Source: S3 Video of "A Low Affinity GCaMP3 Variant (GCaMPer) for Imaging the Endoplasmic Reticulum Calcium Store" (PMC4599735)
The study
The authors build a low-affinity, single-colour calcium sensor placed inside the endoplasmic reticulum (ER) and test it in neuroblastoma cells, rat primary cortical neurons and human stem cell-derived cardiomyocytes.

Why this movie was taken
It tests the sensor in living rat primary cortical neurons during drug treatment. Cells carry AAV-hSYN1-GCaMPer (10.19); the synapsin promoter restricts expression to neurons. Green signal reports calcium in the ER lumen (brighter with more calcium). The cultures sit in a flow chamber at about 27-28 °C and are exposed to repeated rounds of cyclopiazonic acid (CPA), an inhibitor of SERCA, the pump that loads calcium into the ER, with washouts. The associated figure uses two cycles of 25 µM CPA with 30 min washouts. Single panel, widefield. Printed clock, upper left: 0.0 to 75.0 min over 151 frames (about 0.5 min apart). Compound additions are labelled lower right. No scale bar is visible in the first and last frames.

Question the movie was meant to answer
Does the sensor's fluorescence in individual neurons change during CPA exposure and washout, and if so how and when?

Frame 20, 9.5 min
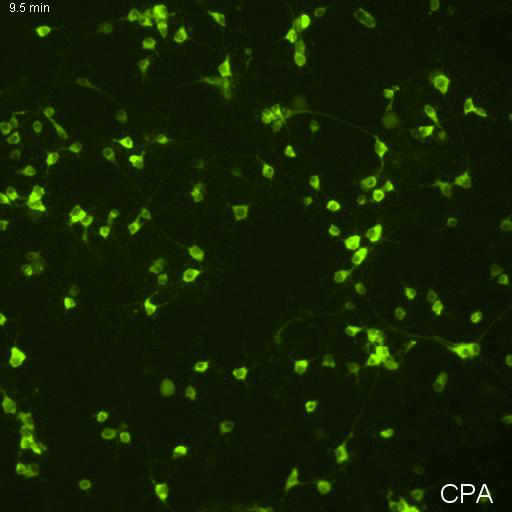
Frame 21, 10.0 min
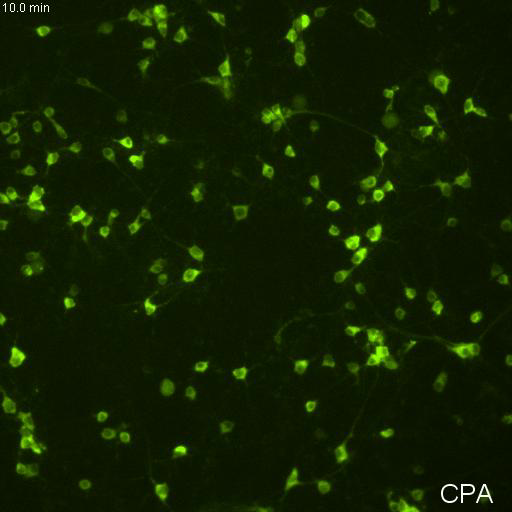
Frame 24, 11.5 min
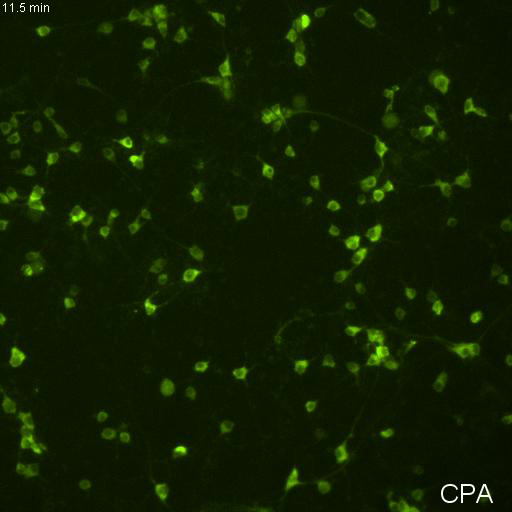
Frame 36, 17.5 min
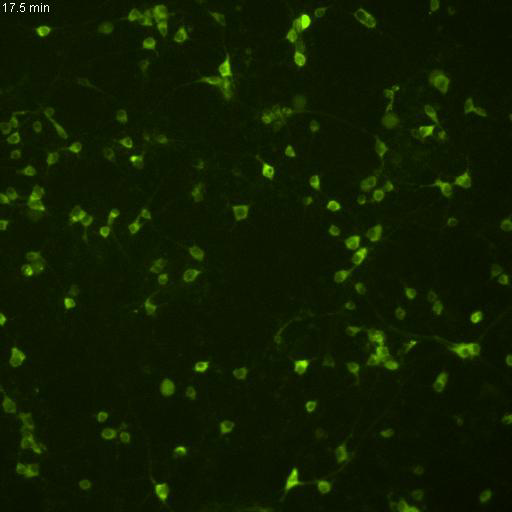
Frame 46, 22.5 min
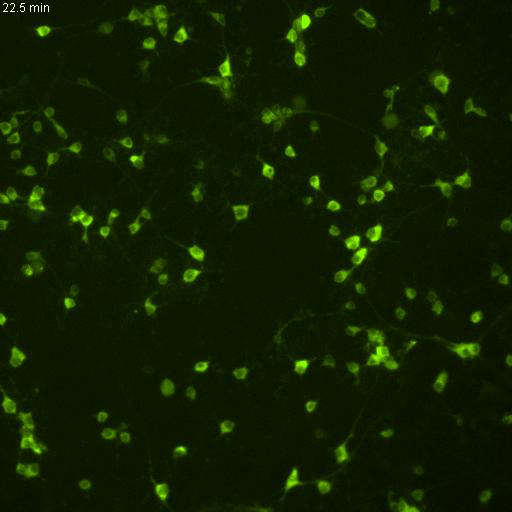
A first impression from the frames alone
Drain/refill timing may follow a visible neurite path rather than distance. Seen: the rosette, the soma at the far end of its process and the triplet all keep draining after the CPA label goes off, in both rounds, and refill late. The nearby string of somata, two of which look joined by a process, reloads early in both rounds and is bright at 49-56 min while the triplet is dim. Inference: neurons along one neurite bundle may share a property such as subtype, synaptic drive, glial contact or coupling that sets leak or SERCA recovery. The notes describe each group but do not link them through the process. This was chosen after viewing, and a few groups could match by chance. The bundle could also mark a shared microenvironment that slows drug clearance.

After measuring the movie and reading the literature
Calcium-store timing not shown to follow neurites
Within this one field, neurons empty their internal calcium store at paces that repeat from one drug round to the next, but neurons joined by a visible process were not measurably more alike than unjoined neurons equally far apart.

When the pump SERCA is blocked, calcium leaks from the ER and the sensor dims. The first reader saw a rosette, the soma at the end of its long process and the triplet beyond keep dimming after the CPA label goes off, while a nearby string brightens, and proposed that timing follows the neurite.

What could not be tested comes first: there is no second neuron field, synaptic block, staining or control-sensor movie, and my tracing was not blind.

The slow draining is real in 6 of 6 chain regions. Their minima come about 5 min after the population median (18 vs 13 min; 51.75 vs 47 min), while the string is fast. Late refilling is not confirmed: half-refill is at 24.0 min in the chain, 23.75 in the string and 25.0 in the population (61.5, 60.0 and 60.5 in round 2). A fourth soma touching the triplet is not slow, and the process base is ambiguous.

The boldest claim I keep is that pace repeats within a neuron. Of 30 slow regions in round 1 and 22 in round 2, 21 are slow both times, against 4.9 expected; 29 of the slowest 33 stay in the slowest quarter. It holds in 87 non-touching regions (rho 0.87). This covers one field only: in the SH-SY5Y movie timing did not repeat (rho 0.04, n=68). The cause is untested.

The neurite claim is not supported. Among 33 visibly joined pairs, partners differ as much as unjoined pairs at matched distance (0.307 vs 0.297, p=0.60); three other timing measures and a timing-blind tracer agree. Counterexamples adjoin the chain: slow 63 and 71 are drawn to fast 73, slow 49 to fast 39.

Some results lean the other way. Only 9 of 33 pairs mix slow with not slow, against 13.2 by shuffling (p=0.068), though that test ignores distance and includes the chain; without touching pairs p=0.15. Power is 85% for a 30% effect but 48% for 20%, and 61% if a third of joined pairs share timing. A partial effect therefore stays possible.

Non-touching neighbours under 30 px are modestly alike in slope (60 pairs, p=0.018), with nothing at 30-50 px. Cell type, surroundings or blur could cause this.

The source paper plots only means and never discusses single-cell timing. The nearest other paper, PMC13317608, ties refill speed to a neuron's own ER structure.

Verdict: repeatable differences between neurons are real here; the neurite path is most likely a coincidence of selection.

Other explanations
1. Joined neurons share a property or are coupled (the reader's idea): about 8%. For: the chain; mixed pairs 9 vs 13.2 expected (p=0.068, not distance-matched). Against: all distance-matched tests and the counterexamples. Thin axons are invisible and the test misses small effects.

2. Shared microenvironment or slow local drug clearance as main cause: about 10%. For: 60 non-touching pairs under 30 px are somewhat alike in slope (0.260 vs 0.325, p=0.018) and half-refill (p=0.02), though half-loss and time of minimum are only p=0.06. Against: no similarity at 30-50 px (p=0.44); fast cells lie beside slow ones; slow cells do not half-refill late.

3. Optical spill and split somata explain similarity of touching regions: likely for much of it (68 touching pairs, 0.157), so the triplet is close to one observation. It cannot explain rosette versus far soma, and per-cell repeatability survives without touching regions.

4. Flow or drug-arrival gradient: under 3%. Slopes have no x or y trend (p=0.19-0.67).

5. Soma size or brightness: area correlates weakly with half-loss (rho 0.27-0.35), not clearly with slope (-0.10, -0.16). Minor at most.

6. Fixed per-cell sensor or pH behaviour rather than calcium handling: not testable; the GCaMP3 control is plotted only as a mean in Fig 4A.

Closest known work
PMC4599735 (source, opened): same movie; population means only, no cell-to-cell or neurite analysis.

PMC13317608 (opened at passages) is the nearest other paper: ER calcium refill in cultured human cortical neurons depends on each cell's ER structure; 25 uM CPA and washout also used; per-cell refill half-times plotted; neurons with fragmented ER fall silent inside synchronously firing networks. Same: store kinetics as a cell property in a connected culture. Differs: engineered ER shape; in the passages read, no drain timing against visible neurites.

PMC8143122 (abstract only): ER morphology varies between neuron types; background.

Left as new: only that drain pace repeats per neuron across two CPA rounds in one field. No paper on neurite-linked store timing was found in 7 title-and-abstract searches.

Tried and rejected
- Automatic ridge tracing at five thresholds: null, but it over-connects crowded regions, so 33 edges were drawn by eye on an uncoloured ridge image, not blind.
- First power estimate (30% shrink gives p about 0.009) had no sampling noise and was too optimistic; replaced by simulation.
- Largest linked slow run: 3 regions, reached in 10% of shuffles; that count includes the choice of edges.
- Slow/not-slow pair count: p=0.068, borderline and against my reading, not distance-matched.
- Flow gradient, soma size and brightness: weak or absent.
- Late refill as a group property: rejected.
- S1 timing: first attempts failed on zero-valued spots; redone in a check, where pace did not repeat between rounds. Neighbours within 50 px differ by 3.3 min against 3.8-4.1 min farther apart, not tested.

